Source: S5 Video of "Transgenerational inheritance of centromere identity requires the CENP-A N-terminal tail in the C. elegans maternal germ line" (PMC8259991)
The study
The authors delete the first 99 amino acids of CENP-A (called HCP-3 in worms), giving the "Δ-tail" allele, and follow centromeres and chromosome segregation over successive generations. Full-length CENP-A is called FL.

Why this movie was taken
It films the first division of an embryo from a heterozygous FL/Δ-tail mother (an F1 embryo), for comparison with an embryo from a Δ-tail/Δ-tail mother, shown in another movie. The F1 embryo's own genotype cannot be told at this stage. ROD-1, a kinetochore component, is tagged with GFP and shown in greyscale (brighter means more ROD-1). Single panel, one embryo. Spinning disk imaging at 20°C, 63× objective; stacks of 10 sections 1 µm apart were taken every 10 s. Whether this is a projection or one plane is not stated. No clock or scale bar is visible in the first and last frames; the file repeats frames (107 frames, about 36 distinct).

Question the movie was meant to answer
Where is ROD-1 in this embryo during the first division, and how does its distribution change over time?

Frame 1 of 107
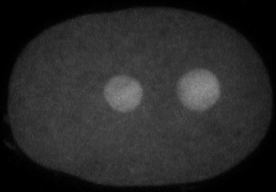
This is a one-cell *C. elegans* embryo before its first mitosis, with the egg's and the sperm's chromosomes still in two separate pronuclei. Worm chromosomes are holocentric: CENP-A chromatin runs along their length, and kinetochores assemble on it to face both spindle poles. From other work, ROD-1 belongs to the RZZ complex, which joins the outer kinetochore downstream of KNL-1 and brings in dynein (through Spindly) and checkpoint proteins. ROD-1::GFP can therefore report whether CENP-A chromatin builds an outer kinetochore. Here the mother carried one FL and one Δ-tail allele, so she could supply full-length CENP-A to the egg. The test is whether ROD-1 loads onto the chromosomes and whether they then align and separate.

At present no kinetochore recruitment is visible. ROD-1 fills both pronuclei smoothly, well above a dimmer cytoplasmic pool, with no lines or spots tracing chromosomes. The sharp edges of this signal suggest that both nuclear envelopes still hold the protein in. The pronuclei lie along the long axis, still apart, one near mid-embryo and one nearer an end. The outer one is probably the sperm pronucleus at the future posterior, with the egg pronucleus migrating toward it, but one frame cannot prove this.

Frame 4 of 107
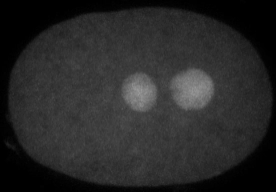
The two pronuclei are being drawn together. The inner one moves toward the outer one, which shifts inward by about half as much, and well over half of the gap between them closes. This supports the earlier guess: a fast-moving egg pronucleus approaching a slower sperm pronucleus is the usual worm pattern. In other work, dynein on the egg pronucleus's envelope walks along microtubules from the sperm-associated centrosomes, while forces on the same asters begin to centre the sperm pronucleus. Neither motors nor microtubules are labelled here.

The egg pronucleus is now narrower along its path and taller across it, and the sperm pronucleus has a shallow dent on the facing side. Microtubules or centrosomes pressing on soft envelopes could cause both, though a shift in focal plane might contribute.

ROD-1 remains diffuse and concentrated inside both pronuclei, its faint graininess no more than noise. The envelopes therefore still appear to retain it, and kinetochore loading has not visibly begun.

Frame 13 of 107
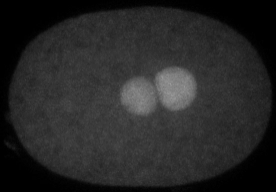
The pronuclei have met and, in the last step, begin to move together toward mid-embryo. The sperm pronucleus now does most of the travelling, while the egg pronucleus edges toward it until they touch, then reverses and moves back with it. This shared direction suggests that the pronuclei are mechanically coupled and being centred. In other work, dynein pulling on microtubules of the sperm-derived asters drives both meeting and centration, and the two centrosomes usually sit at the junction. Neither is labelled here.

The sperm pronucleus flattens where it faces its partner, its earlier dent giving way to a broad contact face, so the envelopes appear to deform against each other. A thin dark seam still separates the two ROD-1 pools, so the nuclei are apposed but not merged.

ROD-1 stays diffuse and nuclear, with no lines or lasting spots. The egg pronucleus looks somewhat dimmer than its partner, possibly because of focus. Kinetochore loading remains undetected.

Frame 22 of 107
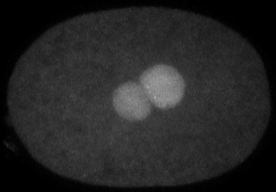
The joined pronuclei continue to centre and have started to rotate as a unit. Both move toward mid-embryo, the sperm pronucleus about twice as far as its partner, which hardly moves at first and then joins in. The line joining them meanwhile tilts steadily, from about 10° to 25° or more off the long axis. In other work, dynein pulling on the asters turns the centrosome pair, usually seated at the junction, onto the long axis, which would swing the pronuclei crosswise. This tilt fits the start of that turn, although the centrosomes are unlabelled.

The pronuclei press closer along a broader contact, but a dimmer seam still separates their ROD-1 pools, so the envelopes probably persist.

Most ROD-1 remains diffuse and nuclear. A few tiny bright points now appear at the sperm pronucleus's rim, the clearest on its contact face. They could be early ROD-1 on condensing chromosomes near the envelope, but they do not hold position between frames, so loading is unproven.

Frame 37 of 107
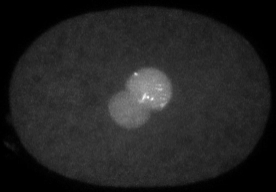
ROD-1 now appears to be loading onto chromosomes in the sperm pronucleus. The faint points left unproven earlier persist through most of this interval and brighten. By the end they have become short bars near the contact face and at the far side, some side by side. This pattern fits outer kinetochores assembling along condensing holocentric chromosomes; the paired bars might be sister kinetochores, but no chromatin marker confirms it. ROD-1 gathering at the envelope is less likely, since several bars lie well inside the outline, though a projection could mislead.

The egg pronucleus stays dimmer and unpatterned. It may be condensing later, loading less ROD-1 or sitting out of focus, so this asymmetry alone cannot be blamed on the maternal Δ-tail allele.

Most ROD-1 remains diffuse and sharply bounded in both pronuclei, so loading begins before obvious envelope breakdown. In other work on eight-cell worm embryos, ROD-1 also first appears on kinetochores inside intact nuclei (PMC6224608). The pair turns to roughly 45° off the long axis, turning more slowly at the end, and its midpoint reaches mid-embryo, so centration is essentially complete.

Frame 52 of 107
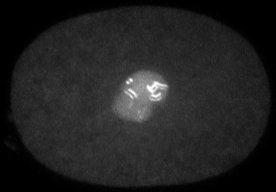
The sperm pronucleus's chromosomes have now built strong outer kinetochores. The short ROD-1 bars lengthen into parallel pairs with a narrow dark gap, and their summed signal rises roughly fourfold. This strengthens the earlier reading: the pairs are most simply sister kinetochores on opposite faces of condensed holocentric chromosomes, with the chromatin itself unlabelled between them. Each pair stays together, so the sisters have not separated.

The bars swing and regroup between neighbouring frames without aligning. Microtubules entering the nucleus could be capturing them, although chromosome drift and focus could contribute.

Only at the end does the egg pronucleus show faint lines, suggesting late or weak loading. Focus remains an alternative, and the cause, including the Δ-tail allele, is untested here.

The sperm pronucleus shrinks steadily and loses its round outline, whereas the egg pronucleus holds its size until the last step and then shrinks abruptly. The seam becomes hard to see. The diffuse ROD-1 inside either pronucleus is not diluted relative to the cytoplasm, so the envelopes may be deforming or starting to open, but they have not let the pool escape. The pair tilts slightly further, to roughly 55°.

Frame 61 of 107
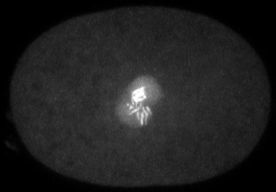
The embryo has entered prometaphase: chromosomes from both pronuclei are being captured and gathered toward a shared plate. The egg's chromosomes catch up first, their faint ROD-1 lines brightening into clear bars. This favours later loading over a failure to load, although they remain dimmer than the sperm's; focus could contribute, and the maternal allele's effect remains untested.

The sharpest change comes in the last step, when the scattered sperm chromosomes collapse into a compact cluster near the junction and the egg's become roughly parallel bars beside it. Together they form a ragged band across the long axis, as expected if unlabelled spindle microtubules from poles along that axis now pull on opposite sister kinetochores. The two parental sets remain distinguishable, and no sisters separate.

Diffuse ROD-1 lingers as two dimmer, soft-edged clouds, now largely emptied of chromosomes on opposite sides of the band. The envelopes are probably opening, while nuclear remnants or slow diffusion still delay mixing with cytoplasm.

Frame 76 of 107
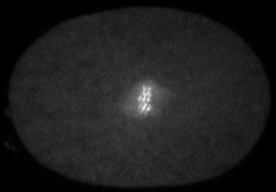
The chromosomes have congressed into one plate, bringing the embryo close to metaphase. The ragged band noted earlier was not yet stable: one pair of ROD-1 bars, probably an egg chromosome, first points outward along the long axis, then is drawn in. The bars next bunch into a splayed cluster, and finally into a compact band across the long axis in which the parental sets can no longer be told apart. All this takes only about five distinct frames, roughly 50 s. Unlabelled microtubules pulling sister kinetochores toward opposite poles would explain it. The band is now short, beaded lines in uneven columns, perhaps the two faces of the plate, and no sisters visibly part.

Kinetochore ROD-1 dims as alignment completes. In other work on the one-cell worm embryo, ROD-1 on chromosomes likewise declines after an early prometaphase peak (PMC5818066). Dynein strips checkpoint proteins from attached kinetochores in fly and human cells, but that study saw no poleward streaming in worms, so the route of loss here is open; focus or chromosome orientation could also contribute.

The two nuclear clouds fade and merge into a halo tapering along the long axis. The envelopes are probably opening further, with remaining ROD-1 dispersing or perhaps joining the spindle.

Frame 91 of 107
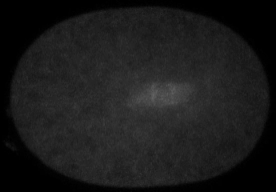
The embryo has finished metaphase and entered anaphase: the sister chromosome sets are separating as ROD-1 leaves their kinetochores. The ROD-1 columns first straighten into two nearly even lines, and a crossbar linking them is resolved, perhaps a chromosome completing its bi-orientation. The lines then part abruptly, their spacing roughly doubling in each of the last two steps, from about 2% to 7% of embryo length in some 20 s, and stay parallel across the spindle.

Both lines move toward one end of the embryo; then the one nearer that end does most of the travelling. Spindle displacement added to separation would explain this. In other work cortical dynein pulls harder on the posterior aster, so that end is probably posterior.

Kinetochore ROD-1 falls almost to the level of its halo, losing over 90% of its signal while the cytoplasmic pool drops by less than a tenth. Bleaching therefore cannot account for it, and release is favoured, in step with checkpoint silencing and kinetochore disassembly; the movie does not show whether dynein carries ROD-1 off. The halo lengthens and narrows, so the remaining ROD-1 probably occupies the spindle region.

No bridge is evident, but faint ROD-1 could miss one. Segregation so far looks orderly.

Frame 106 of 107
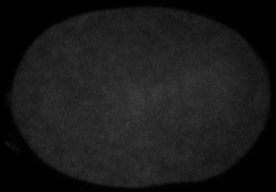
The embryo proceeds through anaphase, and ROD-1 is lost from the kinetochores and then disperses. The two lines disappear within the first step, leaving at most a trace, while the spindle-region halo outlasts them and then loses about two thirds of its excess over the cytoplasm. The cytoplasmic pool hardly dims meanwhile, so release and dispersal fit better than bleaching. Kinetochore disassembly and RZZ release would explain the order. The halo need not be ROD-1 shed from kinetochores: in the companion embryo from a Δ-tail/Δ-tail mother, a spindle-region halo forms with no ROD-1 bars at all. Nuclear ROD-1 kept in the spindle region is a likelier source.

Before fading, the halo lengthens and tilts roughly 30–35° off the long axis, swings back, and in the last frame faintly tilts again the same way. The end toward the probable posterior moves much more than the other, consistent with anaphase spindle rocking, which in other work reflects alternating cortical dynein pulls on the posterior aster. This supports the earlier guess about polarity.

The embryo's outline dips slightly along one side, perhaps from early cortical contraction, but no clear furrow forms. ROD-1 does not visibly re-enter daughter nuclei; a broad, faint haze along the spindle region still stands about a quarter above the cytoplasm. Alignment and initial separation looked orderly, but final segregation is unseen.

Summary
(Times estimated from about 36 distinct frames at 10 s, no clock; total about 6 min.)

CENP-A chromatin runs along holocentric worm chromosomes and seeds outer kinetochores that microtubules pull toward both poles. In other work RZZ, which includes ROD-1, brings dynein and checkpoint proteins there and declines as attachments form (PMC5818066). Dynein stripping, known in fly and human cells, has not been shown to remove it in worms.

Here ROD-1 began inside two separate pronuclei, which met by about 40 s, then centred by about 2 min while rotating together. ROD-1 points appeared in the probable sperm pronucleus from about 70–80 s, became short bars by about 2 min and bright parallel pairs, most likely sister kinetochores, by about 2 min 20–50 s. The probable egg chromosomes followed roughly a minute or more later, with faint lines near 2 min 50 s and clear bars near 3 min 10 s. Kinetochore signal peaked around then. As the envelopes apparently opened, both sets were gathered into one plate by about 4 min 10 s. The two ROD-1 lines parted between about 4 min 40 s and 5 min while dimming, then disappeared. A spindle-region halo outlasted them and rocked while fading. The sets began separating in an orderly way, but the movie ends before daughter nuclei or a clear furrow form.

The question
ROD-1 is first diffuse in both pronuclei (frames 1–13). It then concentrates on chromosomes as short bars (37) and paired lines (52), first in one pronucleus and then the other (61). It marks the metaphase plate (76), follows both separating sets weakly (91), and ends as a faint haze over the spindle region in an otherwise uniform cytoplasm (106).

The movie clearly answers where ROD-1 goes until early anaphase. Late loss from kinetochores is mostly real: their signal falls by over 90% while the cytoplasm dims by less than a tenth. How it is removed is not shown. This embryo can build ROD-1-positive kinetochores. The companion embryo from a Δ-tail/Δ-tail mother keeps ROD-1 in its pronuclei but shows no bars, which points to maternal full-length CENP-A. One embryo of each kind, this one of unknown genotype, cannot establish that cause, and final segregation is unseen.

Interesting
1. Probable sperm chromosomes acquire visible ROD-1 before egg chromosomes (22–61). They may condense earlier, perhaps nearer active centrosomes, or carry different CENP-A chromatin. Earlier condensation gains some support from a companion F1 embryo with KNL-2::GFP, where sperm chromosomes resolve into separate rods while the egg's are still tangled. I am fairly sure of the delay, but unsure of its cause; focus may contribute. Test: image full stacks with histone and CENP-A markers in embryos from FL/FL and FL/Δ-tail mothers.

2. ROD-1 pairs form while nuclear pools remain bounded and undiluted (37–52), so nuclear import may preload kinetochores before microtubules gain full access. In eight-cell embryos ROD-1 loads about 3 min before envelope breakdown (PMC6224608), whereas in one-cell embryos its rapid rise was timed from breakdown (PMC5818066). I am moderately confident, as envelope permeability was inferred. Test: add lamin and tubulin markers and a soluble nuclear reporter, then block ROD-1 import.

3. The spindle-region halo outlasts kinetochore ROD-1 (91–106). The Δ-tail/Δ-tail companion forms a halo without kinetochore ROD-1, so it probably derives from the nuclear pool, bound to spindle microtubules or held by surrounding membranes. In other work some nuclear envelope remnants surround the spindle until anaphase onset (PMC10355831). The order is fairly secure; what holds ROD-1 there is uncertain. Test: co-image tubulin and endoplasmic reticulum, measure recovery after photobleaching, and depolymerise microtubules acutely.

